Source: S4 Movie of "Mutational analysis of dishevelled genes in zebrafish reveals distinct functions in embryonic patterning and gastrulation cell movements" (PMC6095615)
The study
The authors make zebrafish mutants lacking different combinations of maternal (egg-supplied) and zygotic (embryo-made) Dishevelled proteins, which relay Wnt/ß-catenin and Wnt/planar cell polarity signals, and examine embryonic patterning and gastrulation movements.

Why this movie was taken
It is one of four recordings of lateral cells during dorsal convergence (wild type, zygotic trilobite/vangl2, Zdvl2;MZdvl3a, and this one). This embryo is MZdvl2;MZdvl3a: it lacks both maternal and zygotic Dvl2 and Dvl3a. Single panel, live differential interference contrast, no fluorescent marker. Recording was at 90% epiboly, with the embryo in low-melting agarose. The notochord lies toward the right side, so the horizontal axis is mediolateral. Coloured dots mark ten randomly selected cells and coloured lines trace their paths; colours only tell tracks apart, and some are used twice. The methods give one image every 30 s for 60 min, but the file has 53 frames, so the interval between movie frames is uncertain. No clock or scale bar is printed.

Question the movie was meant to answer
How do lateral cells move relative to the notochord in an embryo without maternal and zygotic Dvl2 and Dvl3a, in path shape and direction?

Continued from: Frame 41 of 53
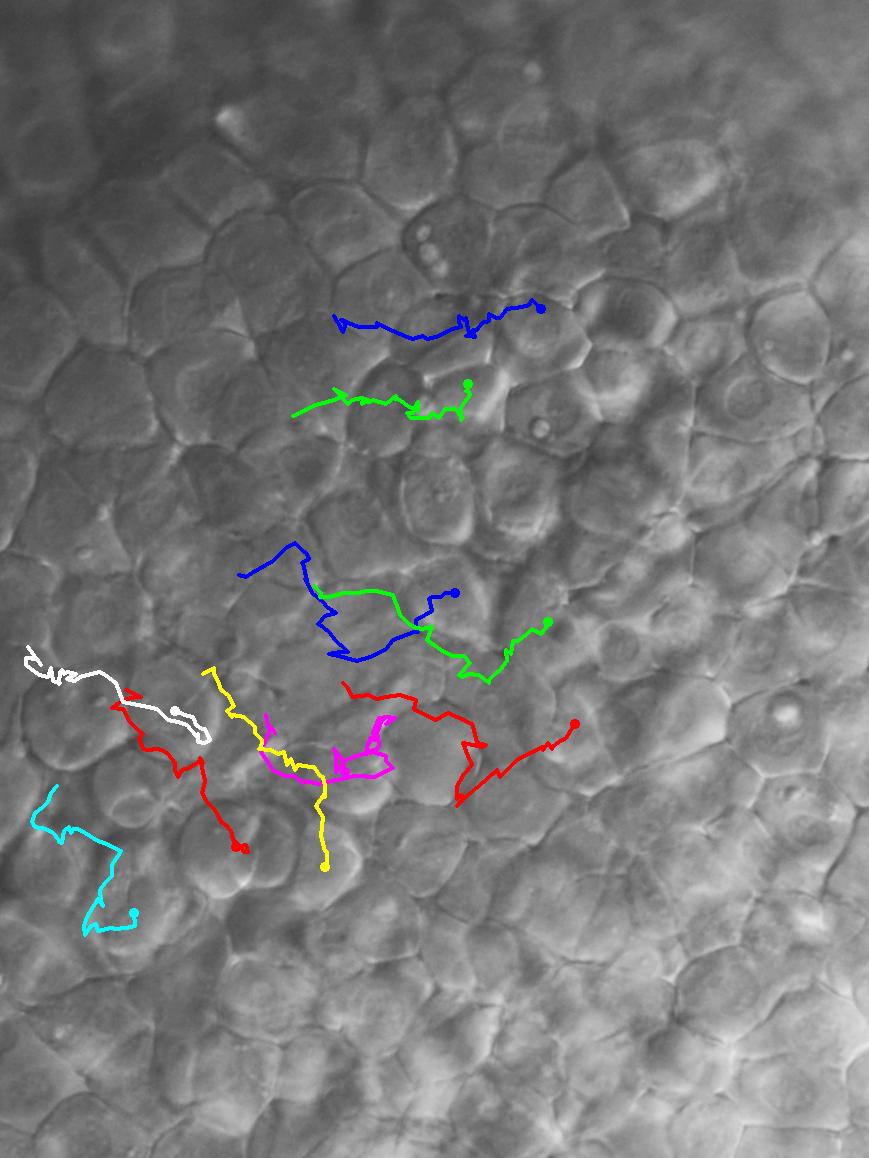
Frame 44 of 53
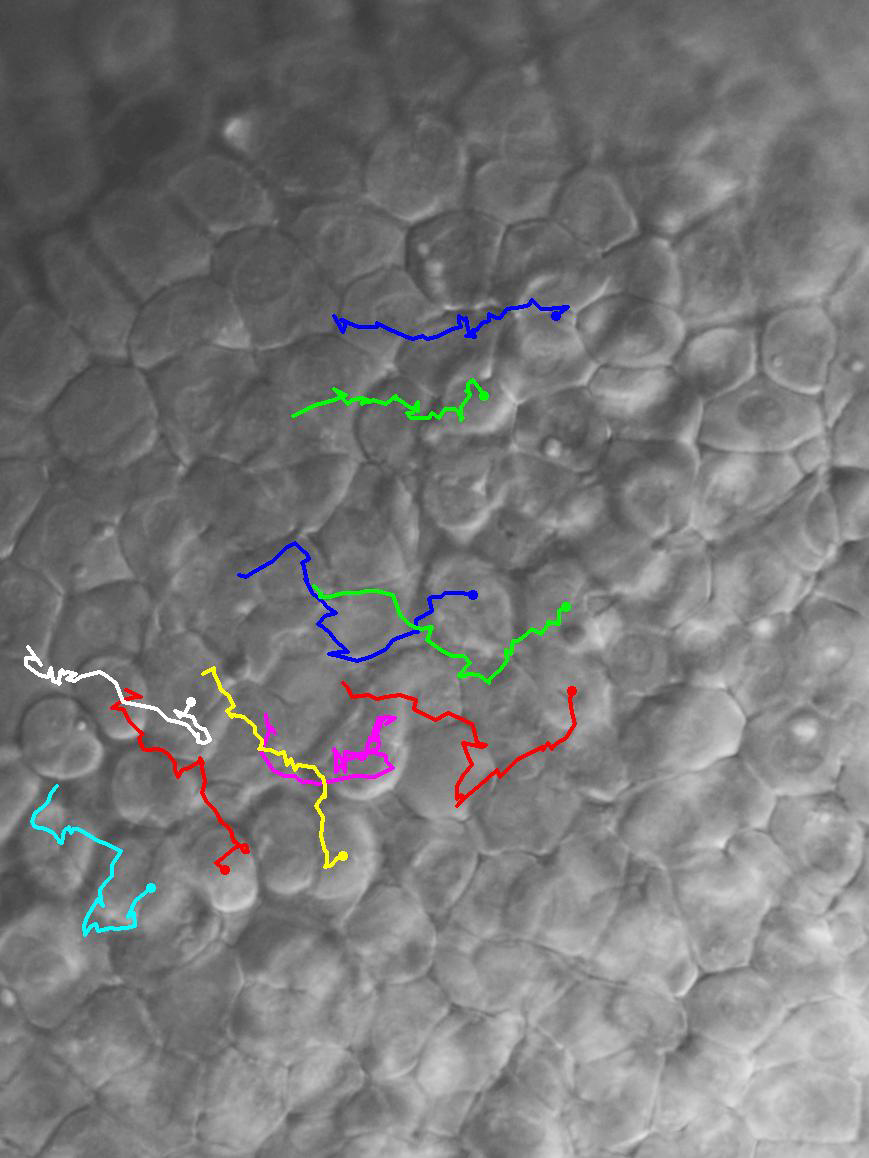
Medial progress is now mostly shared tissue movement, and independent motility shows up along the other axis. The uppermost pair, the middle pair and several lateral cells each gain about a sixth to a fifth of a cell diameter toward the notochord, barely more than unmarked cells nearer the midline. The uppermost cell first surges past this, then slips back. The middle pair's follower advances with a round outline, so its step needs no mediolateral elongation.

The lowest leading cell makes no medial gain and moves steadily anteroposteriorly by about a third of a diameter, opposite to the unmarked cells. Several lateral cells also turn that way, so drift cannot explain these paths; misdirected motility or local rearrangement probably does.

The smooth sphere completes its division, parting into two smaller rounded daughters side by side along the mediolateral axis. The track follows the daughter farther from the notochord, so its medial loss is largely cytokinetic. In the same few frames a large unmarked sphere on the far lateral side also furrows and splits in two. Division thus continues among these cells and shifts tracks without any migration.

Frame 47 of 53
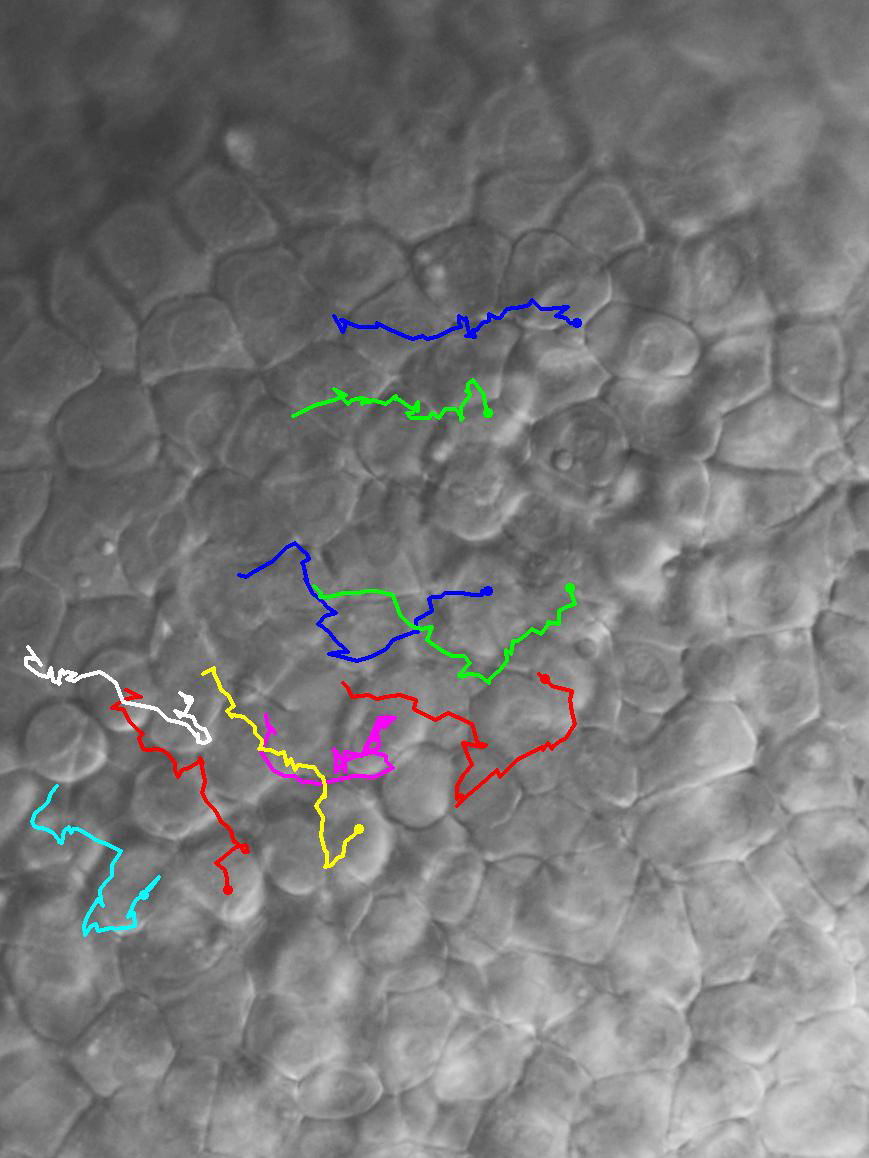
The lowest leading cell now turns back again and loses part of its dorsal gain, so its independent motility has no lasting heading. It retreats by about a third of a cell diameter and swings obliquely away from its wedge-shaped neighbour, before recovering slightly in the last step. Unmarked cells just ahead shift medially and the opposite way anteroposteriorly, so flow or drift cannot carry it back. Misoriented protrusion or local rearrangement probably does.

The middle pair also travels against that anteroposterior shift. Its leader gains a little ground, then gives most of it back, while its follower edges medially and closes up behind it. The uppermost pair, in contrast, mostly follows the surrounding tissue.

Farther lateral, one cell moves obliquely toward the notochord, but the lowest advances and then reverses, and the farthest merely oscillates. The marked daughter of the recent division stays rounded and moves mainly along the anteroposterior axis, with almost no medial gain. Without Dvl2 and Dvl3a, motility thus outlasts directional persistence.

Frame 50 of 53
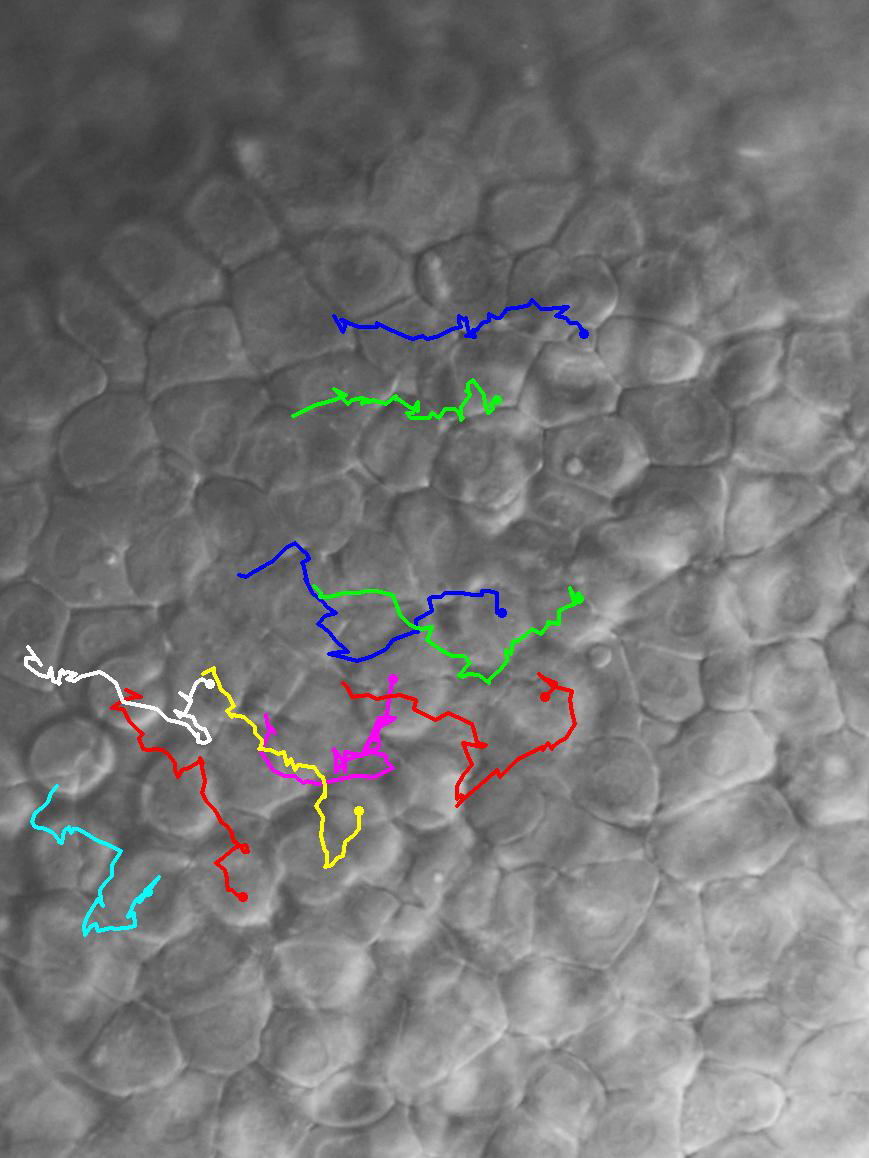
The cells nearer the notochord now lag the tissue around them, while the clearest independent movement runs along the anteroposterior axis among the cells behind. Unmarked cells toward the midline gain roughly a sixth of a cell diameter, but the leader of the middle pair gains less. Its follower moves medially about as far as that tissue but turns sharply along the anteroposterior axis, so shared flow or drift could explain much of the pair's medial gain. The lowest leading cell recovers a little ground with this flow, then loses it in the last step, which the flow cannot explain.

Two cells behind it move against the shared anteroposterior shift, one by nearly half a diameter with little medial gain; misoriented motility or local rearrangement is likely. The farthest lateral cell stops oscillating and advances by about a quarter of a diameter, more than the shared shift, so dorsal bias can return late. The lowest lateral cell nearly stalls. Without Dvl2 and Dvl3a, neighbours thus still move, but not in a common direction.

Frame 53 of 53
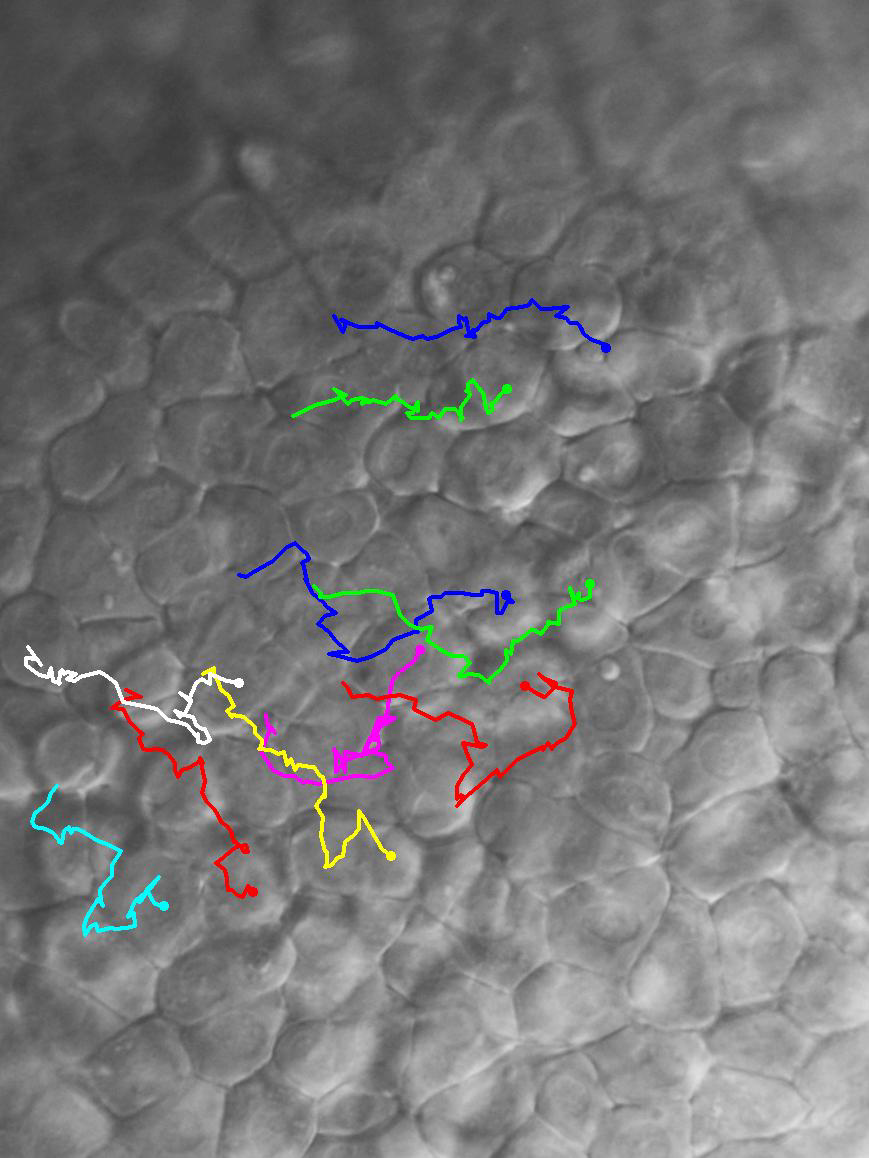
The lateral cells end as they have behaved throughout, biased toward the notochord but poorly coordinated. The lowest leading cell retreats by roughly a fifth of a cell diameter while the polygonal cells just ahead shift medially, so flow or drift cannot carry it back. The middle pair gains no more medial ground than those cells and moves the opposite way anteroposteriorly. Behind them, two cells advance by about a third of a diameter, one straight toward the midline and one obliquely. A third track jumps as far, but its round body moves much less, so re-marking probably inflates that step.

Over the movie, all ten cells finish nearer the notochord, by about one to three diameters. The uppermost and middle paths hold their medial heading best, with half or more of their length spent as net medial gain, while the other six manage about a fifth to two fifths as they bend, loop and reverse. Without maternal and zygotic Dvl2 and Dvl3a, motility and dorsal bias persist, aided by shared tissue movement, while directional persistence is poor. That fits weakened planar polarity signalling, although altered patterning could contribute and these tracks alone cannot separate the two.

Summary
In a zebrafish gastrula, lateral cells converge on the dorsal midline. In other work, Wnt/planar cell polarity signalling through Dishevelled orients their protrusions and shape. Here, without maternal and zygotic Dvl2 and Dvl3a, cells stay motile and biased toward the notochord but rarely hold a heading. Frames are used as times because the interval is uncertain.

In frames 1–4 the cells are loose and mostly rounded, and one early medial jump is cytokinesis. In frames 7–14 the cells nearer the notochord converge, and one briefly becomes mediolaterally oval. In frames 17–26 leading cells stall, turn and retreat. In frames 29–35 several restart, then the run fades. In frames 38–53 shared movement supplies much of the medial gain, while individual cells wander along the anteroposterior axis; around frames 41–43 a second marked cell and an unmarked neighbour divide. All ten tracks end nearer the notochord, by about one to three cell diameters. Unmarked tissue shifts medially by roughly two diameters, so much of the gain may be shared flow or embryo drift. By then the visible cells are closely packed and polygonal, with no consistent mediolateral elongation, although the focal plane has probably changed and some may be overlying ectoderm.

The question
Lateral cells still move dorsally, but by indirect, angular paths. Net displacement averages 0.46 of path length (0.26–0.63 per cell), against 0.79 (0.74–0.86) in the wild-type recording, 0.63 in trilobite/vangl2 and 0.64 in Zdvl2;MZdvl3a. Here 0.41 of the path becomes medial gain, against 0.77 in wild type; Zdvl2;MZdvl3a (0.41) and trilobite (0.33) are equally low, but their cells mostly veer together along the anteroposterior axis, whereas these cells bend separately. If the frame interval matches, these cells crawl about five-sixths as fast as wild-type ones, so direction fails more than motility. The lowest leading cell shows this best: it advances by frame 14, detours by frame 26, reaches its medial maximum around frame 41 and retreats by frame 53. Two lateral cells end displaced along the anteroposterior axis at least as far as medially, part of which is shared tissue shift.

The movie answers path shape and net direction fairly clearly, but the cause only partly. There is one embryo and ten tracks per genotype, with shared movement and two marked divisions here. Such double mutants specify dorsal fates normally but have posterior patterning defects [PMC7554312], so polarity and patterning effects cannot be fully separated.

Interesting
1. Protrusion and translocation separate in time. Cells extend toward the notochord without body movement in frames 9 and 26, then advance in frames 12 and 29. Traction or adhesion may be intermittently limiting. Confidence is moderate to low. Mosaic membrane and F-actin labels, with cadherin or myosin reporters, would test this.

2. Path quality varies along the anteroposterior axis: the upper and middle four cells turn 0.50–0.63 of their path into medial gain, the other six only 0.22–0.42. Guidance, crowding or tissue flow may differ locally, or the small remaining Dvl pool may be used unevenly. Even the best paths are less direct than every wild-type track, but few cells support the gradient. Tracking all nuclei in 3D, subtracting local flow and comparing several mutant and wild-type embryos would test it.

3. Division can mimic or mask convergence. Cytokinesis in frames 1–4 shifts a tracked daughter medially by about a quarter of its final gain, after which it nearly stalls; cytokinesis in frames 40–43 moves another track away from the notochord. Confidence in both divisions is high, but whether division affects net convergence is unknown. Labelled chromatin would allow division steps to be removed and division orientation measured, and brief mitotic inhibition would test the contribution.

